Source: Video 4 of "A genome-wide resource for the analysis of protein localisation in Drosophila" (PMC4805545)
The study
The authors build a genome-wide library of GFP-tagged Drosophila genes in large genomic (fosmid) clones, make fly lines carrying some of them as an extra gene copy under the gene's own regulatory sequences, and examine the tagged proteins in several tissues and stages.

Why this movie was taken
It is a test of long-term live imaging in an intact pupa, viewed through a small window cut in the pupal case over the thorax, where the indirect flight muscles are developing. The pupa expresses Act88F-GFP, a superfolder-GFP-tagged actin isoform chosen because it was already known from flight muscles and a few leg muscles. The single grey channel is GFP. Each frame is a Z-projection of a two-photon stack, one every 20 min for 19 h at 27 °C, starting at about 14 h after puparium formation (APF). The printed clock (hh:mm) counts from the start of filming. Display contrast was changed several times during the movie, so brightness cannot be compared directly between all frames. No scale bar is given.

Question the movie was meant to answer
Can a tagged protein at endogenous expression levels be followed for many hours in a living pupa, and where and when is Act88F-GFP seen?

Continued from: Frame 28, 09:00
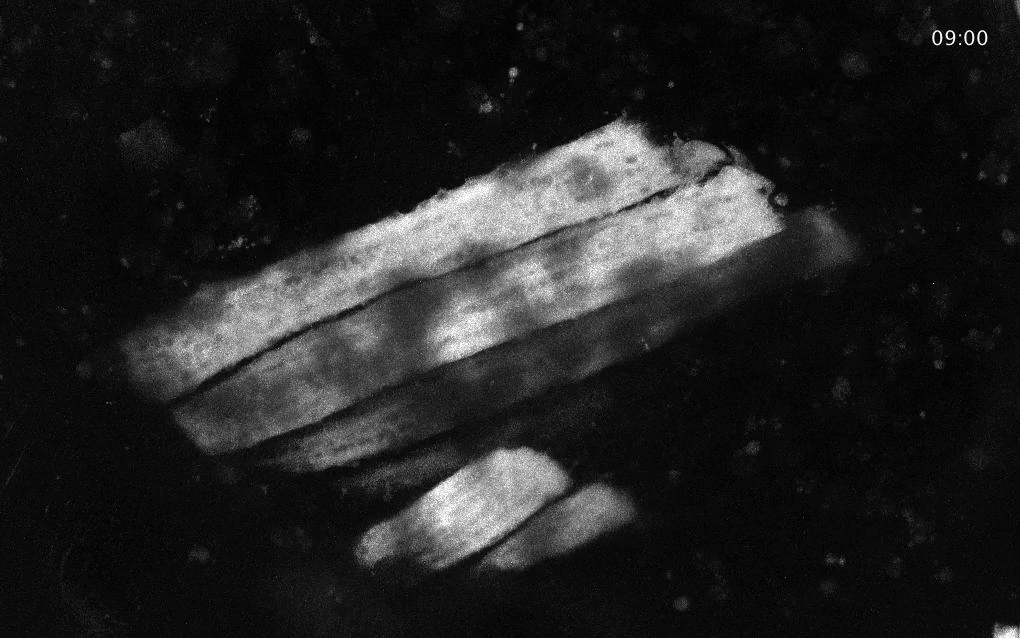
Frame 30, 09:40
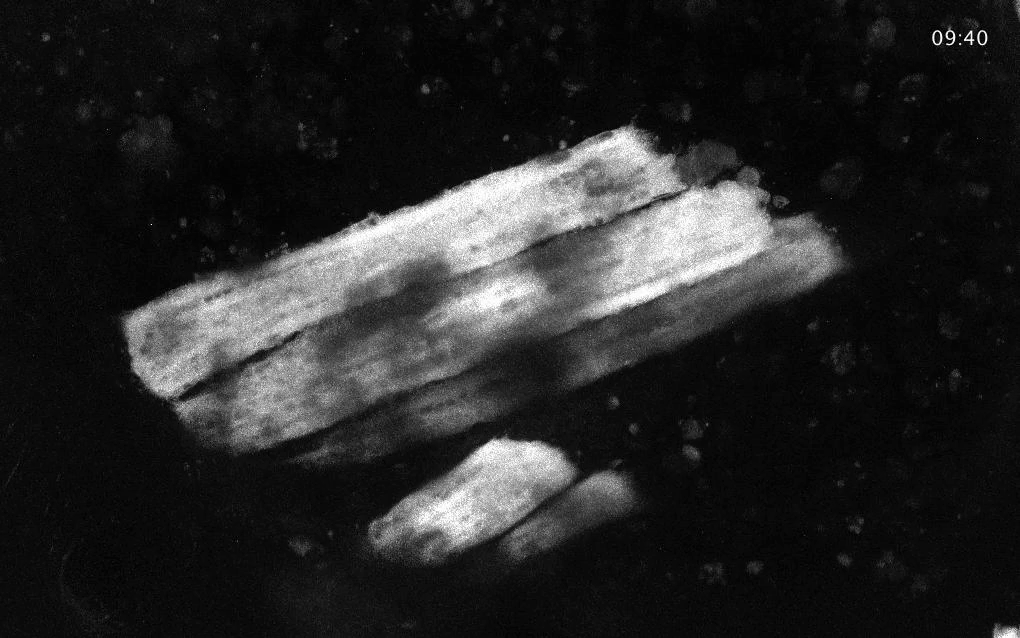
The dorsal longitudinal myotubes keep compacting while their Act88F-GFP becomes organised along the fibre axis. The second and third tips draw back again at the shared end, and the second, now rounder there, is about a tenth shorter than before 06:20. The upper myotube, whose far tip reappears from shadow only slightly inward, has shortened less, so the fibres do not compact in step.

By 09:40 fine lengthwise streaks run through the second and third myotubes and along parts of the upper one, more continuous than the earlier rows of nuclei. Actin bundles aligning under tension between attachments would look like this, although higher signal could sharpen them. In other work, immature myofibrils appear several hours later, and none are resolved here.

The remnant lobe is no longer shrinking. It is rounded and dimmer than its neighbours at 09:40, with small round bodies beside it along the second's tip. This weakens my reabsorption reading and favours shed cytoplasm breaking up, though shadowing could explain the dimming. The lowermost myotube again fades from view, probably hidden.

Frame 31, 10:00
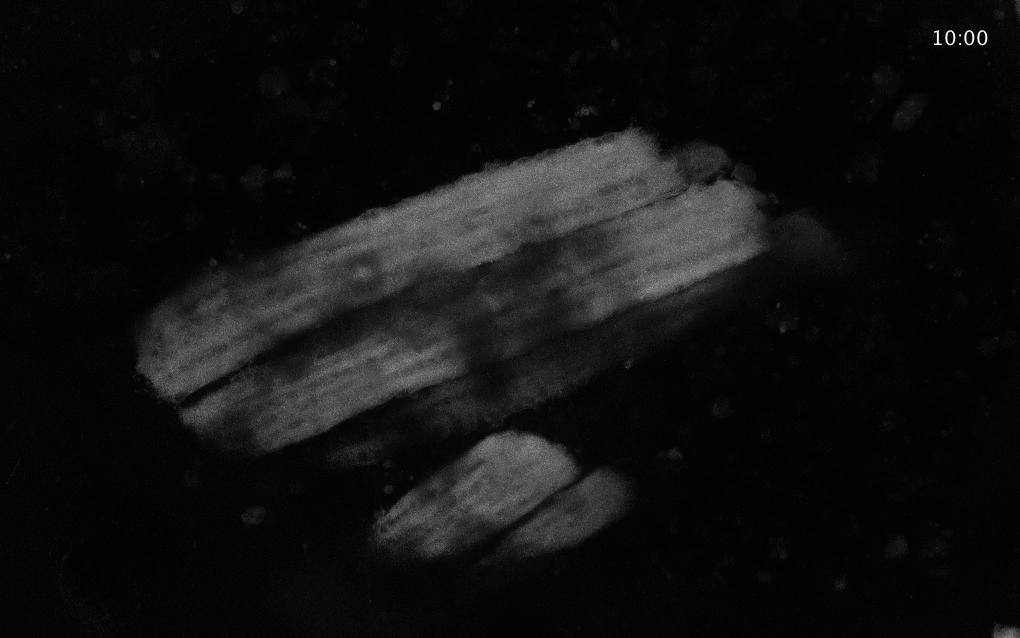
The dorsal longitudinal myotubes keep their lengthwise actin organisation, now at about 24 h APF. Every structure dims together, which is a display change and not loss of Act88F-GFP. Several parallel streaks still run through the second myotube, especially its far half, and through parts of the upper one and the larger presumed dorsoventral muscle. Because they survive the lower setting, brighter display alone did not create them. Aligned actin bundles between rows of nuclei are the likely basis, but less saturation may also reveal them more clearly, and neither myofibrils nor sarcomeres are resolved.

Compaction shows little further progress in these 20 min: the upper myotube's far end moves slightly in and looks rounder, the second's shared-end tip draws in a little, and the third's tip, now dim, stays where it was. The second nevertheless remains about a tenth shorter than before 06:20. The larger dorsoventral muscle's angular end becomes a smooth dome, consistent with cortical tension. The remnant lobe persists, neither clearly reabsorbed nor broken up.

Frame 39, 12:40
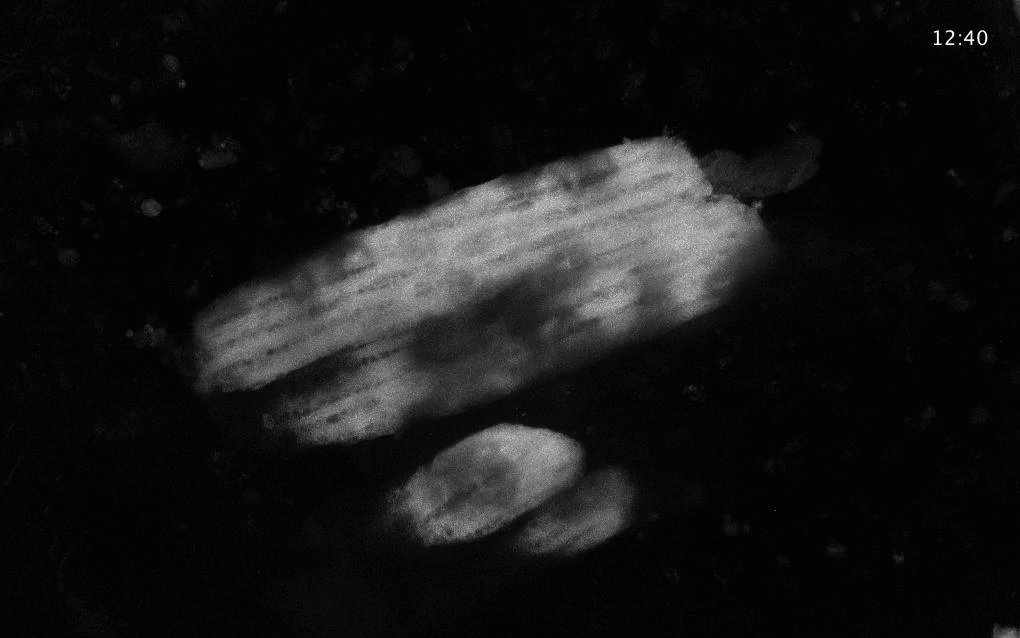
The dorsal longitudinal myotubes are still compacting, as in other work at this age (about 26–27 h APF here). The upper myotube loses about 4–5% of its length and widens, as expected if volume is kept. Its far end moves inward while its shared-end tip moves outward; the presumed dorsoventral muscles first drift outward too and then partly return, so some of this is whole-tissue motion. The second seems to lose more, but shadow exaggerates that. The blunt ends suggest anchorage to unseen tendon cells. The cleft between the pair closes to a seam except near the far end.

Act88F-GFP keeps accumulating or becoming denser: the upper fibre brightens by about half and the larger dorsoventral muscle also gains, while a stationary bright patch at the edge of the field holds steady, so display is not the cause. The signal forms long lengthwise bands separated by beaded dark rows, sharpest at the far ends, probably actin bundles with nuclei lined up between them. Individual myofibrils and sarcomeres remain unresolved.

The dim remnant extends outward as lobed bodies rather than shrinking, so my reabsorption reading looks wrong; these may be shed pieces or free cells. The third myotube fades out after 11:00, probably hidden or out of the imaged depth.

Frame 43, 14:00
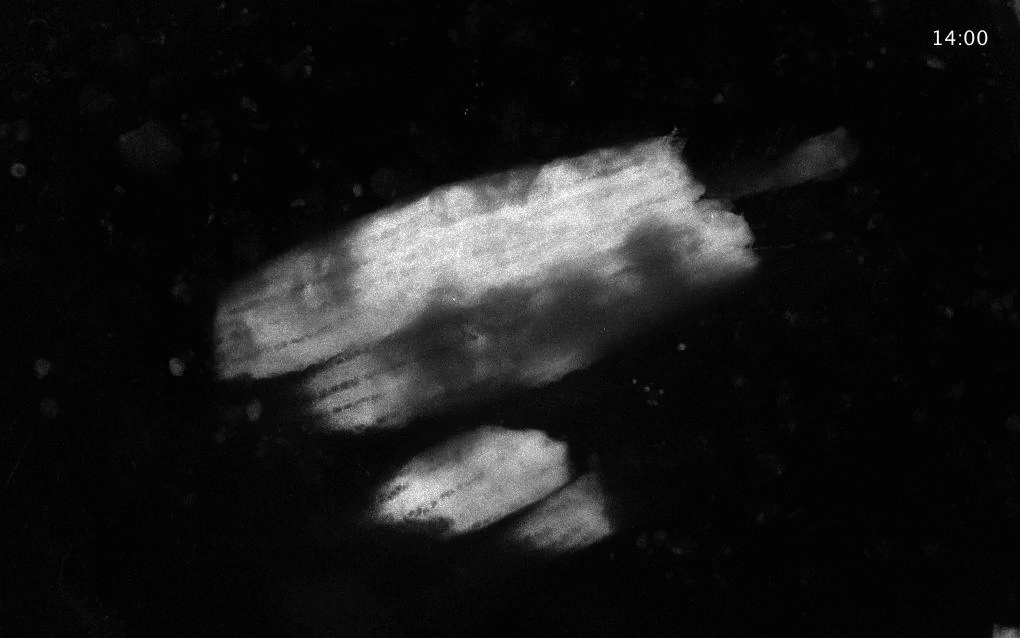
The dorsal longitudinal myotubes keep compacting, now at about 28 h APF. The upper one's far end moves inward in small steps and its tip at the shared end draws in slightly too, costing roughly another 6–7% of its length. The second draws in at its far end and slightly at its shared end. The larger presumed dorsoventral muscle shifts the opposite way to the far end without clear shortening, so simple sample drift cannot explain the change. The shared-end tips stay blunt and ragged, with a few fine spikes, consistent with pulling against unseen tendon cells.

Act88F-GFP still rises: the upper fibre brightens by about a third and the dorsoventral muscle by more, with the stationary edge patch unchanged. Passing shadows affect the exact size of the gain. Beaded dark rows now stand out near the far ends and in the larger dorsoventral muscle, probably nuclei between actin bundles; myofibrils remain unresolved. Both dorsoventral muscles change from domed to angular ends, perhaps as tension concentrates at attachments.

The dim "remnant" fades, then reappears as an elongated club tapering back to the upper pair. That argues against my loose-fragment reading: it may be a stretched extension or a deeper fibre. Shifting shadows hide much of the second myotube.

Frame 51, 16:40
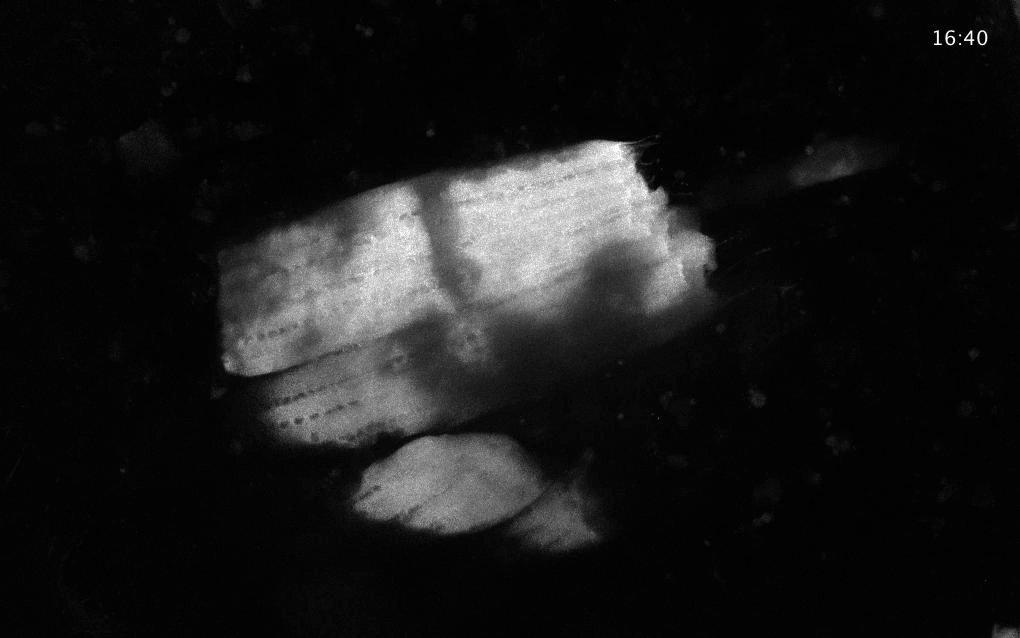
The dorsal longitudinal myotubes finish compacting, at about 30 h APF by the clock. The upper one loses a further 10–12% of its length, nearly all by 16:00, then holds steady to 16:40. Its rate of shortening is much as before. It also widens markedly and its far end becomes a squarer edge, as expected if volume is kept. Its shared-end tip draws in steadily until 16:00 while the far end moves little, but the presumed dorsoventral muscles shift toward the far side by a similar amount, so the apparent change of active end is mostly whole-tissue drift. In other work, these fibres are shortest at about 30 h APF and have by then begun myofibril assembly (PMC6453563).

Act88F-GFP stops rising: the upper fibre levels off from 15:00 and the larger dorsoventral muscle begins to dim.

The shared-end tips become stepped, with fine filaments trailing outward, probably thin muscle processes or retraction fibres along unseen tendon extensions. The elongated club does not follow the retreating tip, which favours a separate, deeper fibre.

Beaded nuclear rows sharpen; myofibrils remain unresolved. The dark band lengthening across the upper myotube is probably overlying tissue, since the fibre's outline and axis continue across it.

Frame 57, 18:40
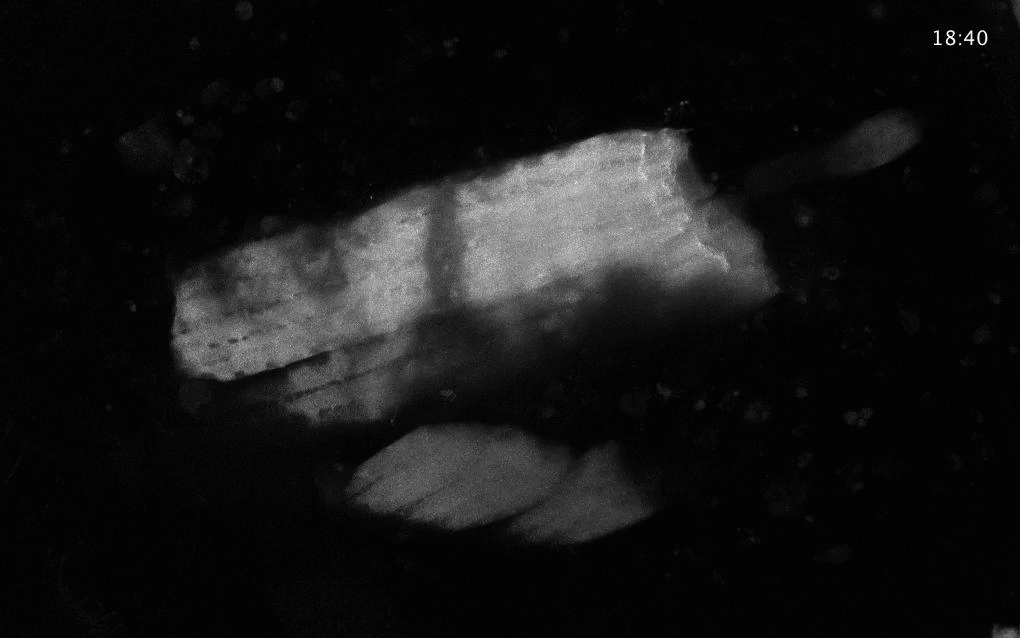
The dorsal longitudinal muscles have reversed from compaction to elongation, now near 33 h APF by the clock. The upper fibre's ends move apart slowly at first, then faster after about 17:40, adding nearly a quarter to its length. The two ends advance by similar amounts, and the dark band across the fibre stays nearly put between them, so simple drift cannot do this. The far end also narrows, as expected if stretching outpaces added volume. In other work, flight muscles reach their shortest at about 30 h, assemble immature myofibrils, then grow back along the thorax; tendon extensions yielding probably lets the ends advance. Myofibrils remain unresolved here.

The upper fibre dims by about a fifth and the larger dorsoventral muscle by more, with the stationary edge patch steady. Thinning, dilution, bleaching or a change of depth could each explain this, so it is not evidence that Act88F has been switched off.

A bright jagged seam sharpens at the shared end, perhaps actin concentrated at the muscle–tendon junction; the dimmer wedge beyond may be a deeper fibre. The smaller dorsoventral muscle also extends outward. The elongated club shifts outward too, which fits either a deeper fibre or linked tissue. A granular round cell passing over the upper fibre at 17:20–17:40 casts a local shadow, supporting the overlying-cell explanation; the second fibre's fading is probably similar.

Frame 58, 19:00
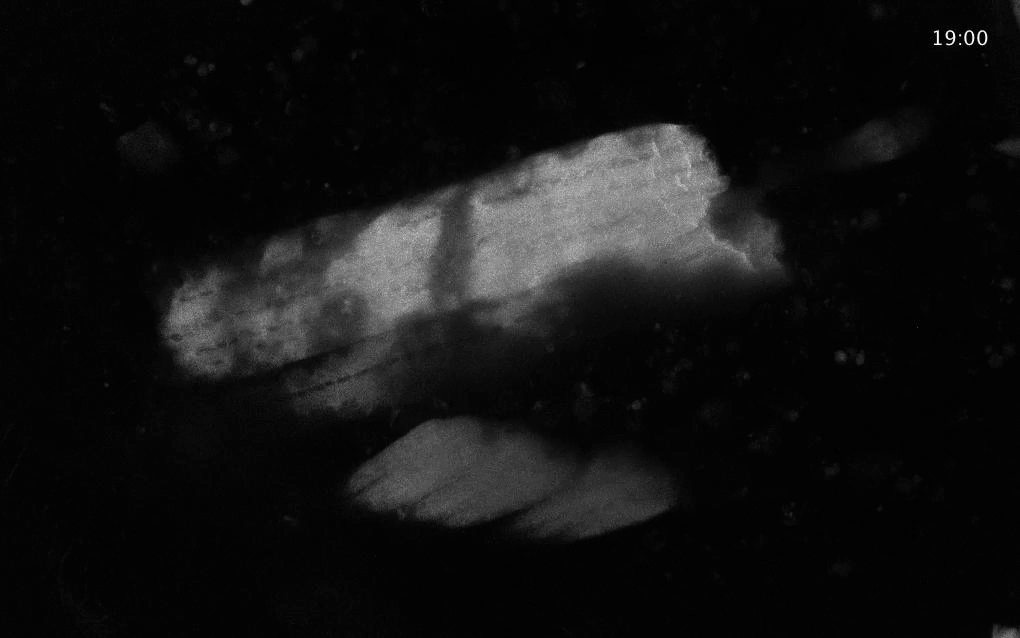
The upper dorsal longitudinal fibre keeps elongating, at about 33 h APF. Its far end advances slightly and its shared-end tip much more, adding about 5% in 20 min. The overlying dark band shifts toward the shared end, so drift explains part of that tip's advance but not the opposite movement of the far end. The smaller presumed dorsoventral muscle extends outward too, though a lifting shadow may contribute. The muscles dim a little further while the stationary edge patch does not; thinning, depth or bleaching could cause this as well as lower expression.

The shared-end tip turns from ragged to rounded, and fibre now lies beyond the seam's upper part, which breaks into short pieces. My muscle–tendon junction reading therefore looks too simple there: the pieces may be local actin concentrations or overlapping membranes, while the lower seam still borders the dim wedge. Patchiness near the far end is probably more overlying cells.

Over 19 h, Act88F-GFP stayed visible mainly in flight muscles, from splitting through compaction to elongation. Myofibrils and sarcomeres were never resolved.

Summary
Flight-muscle myotubes switch on Act88F early, fill with the tagged actin, then reshape between their attachments. At 00:00 (about 14 h APF) they barely exceed their surroundings; by 02:40 they stand far above the honeycomb cells, which do not brighten. From 02:00 to about 05:40 the upper dorsal longitudinal pair separates as strands break and a nucleus-rich bridge thins, probably one larval template splitting. The myotubes then thicken and pack together, probably fed by myoblast fusion, which was not resolved. Compaction begins between about 06:20 and 07:20 (20–21 h APF): by 10:00 the second fibre has lost about a tenth of its length and the third's tip has retreated steadily. It ends at about 16:00, with the upper fibre roughly a quarter shorter and visibly wider. That fibre then re-elongates by 25–30% through 19:00. Lengthwise actin streaks are clear by 09:40, and beaded dark rows, probably nuclei between actin bundles, by 12:40. In other work, such muscles compact from about 20 h while tendon cells form long extensions, are shortest and have begun myofibril assembly by 30 h, then regrow (PMC6453563). Neither tendon cells nor myofibrils could be seen here, so that mechanism is inferred.

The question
The movie clearly shows that Act88F-GFP can be followed for 19 h in a living pupa: the same upper fibre is traceable through 04:20, 08:00, 12:40 and 19:00 and keeps changing shape in a developmentally sensible way. It answers where and when only partly. Strong signal lies in the dorsal longitudinal and presumed dorsoventral muscles. It rises from the start and, within the unchanged display of 10:00–14:40, roughly doubles again; it levels off from about 15:00 in the upper fibre and falls by about 30% from 17:20 to 19:00. Projection, compaction, bleaching and depth prevent reading these later changes as expression alone, and several fibres fade behind overlying tissue. Leg muscles were not identified. Untagged controls are needed to exclude autofluorescence in round cells; the large polygonal cell brightens with the muscles and then suddenly loses its signal, which is unexplained. The movie does not test whether expression is endogenous; that rests on the fosmid design.

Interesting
1. Splitting leaves cytoplasmic remnants. Strands break by 02:20, but stubs and lobes persist for hours. Some may be reabsorbed and some shed. Breakage is fairly secure; the remnants' fate is not. A membrane marker with faster imaging, plus laser cutting of strands, would test tension and continuity.

2. Neighbouring fibres do not compact alike. From 06:20 to 10:00 the second loses about 10% of its length but the upper only about 5%. From 10:00 to 16:00, measured against the dorsoventral muscle, the upper fibre shortens mostly at its far end, yet it later elongates at both ends about equally. Attachments may mature or yield at different times. I am moderately confident of the lengths, less so of the ends, since the reference muscle also changes shape. Imaging tendon cells with fixed landmarks, then cutting one attachment, would test this.

3. The larger presumed dorsoventral muscle is already the brightest band at 00:00 and stays brighter until about 07:00; the upper dorsal fibre matches it by about 08:00. Founder-derived muscles may activate Act88F before template-derived ones. I am unsure, because depth could explain it and the muscle's identity is presumed. Fixed-setting imaging with a lineage marker, or Act88F transcript counts from 12–16 h APF, would test it.

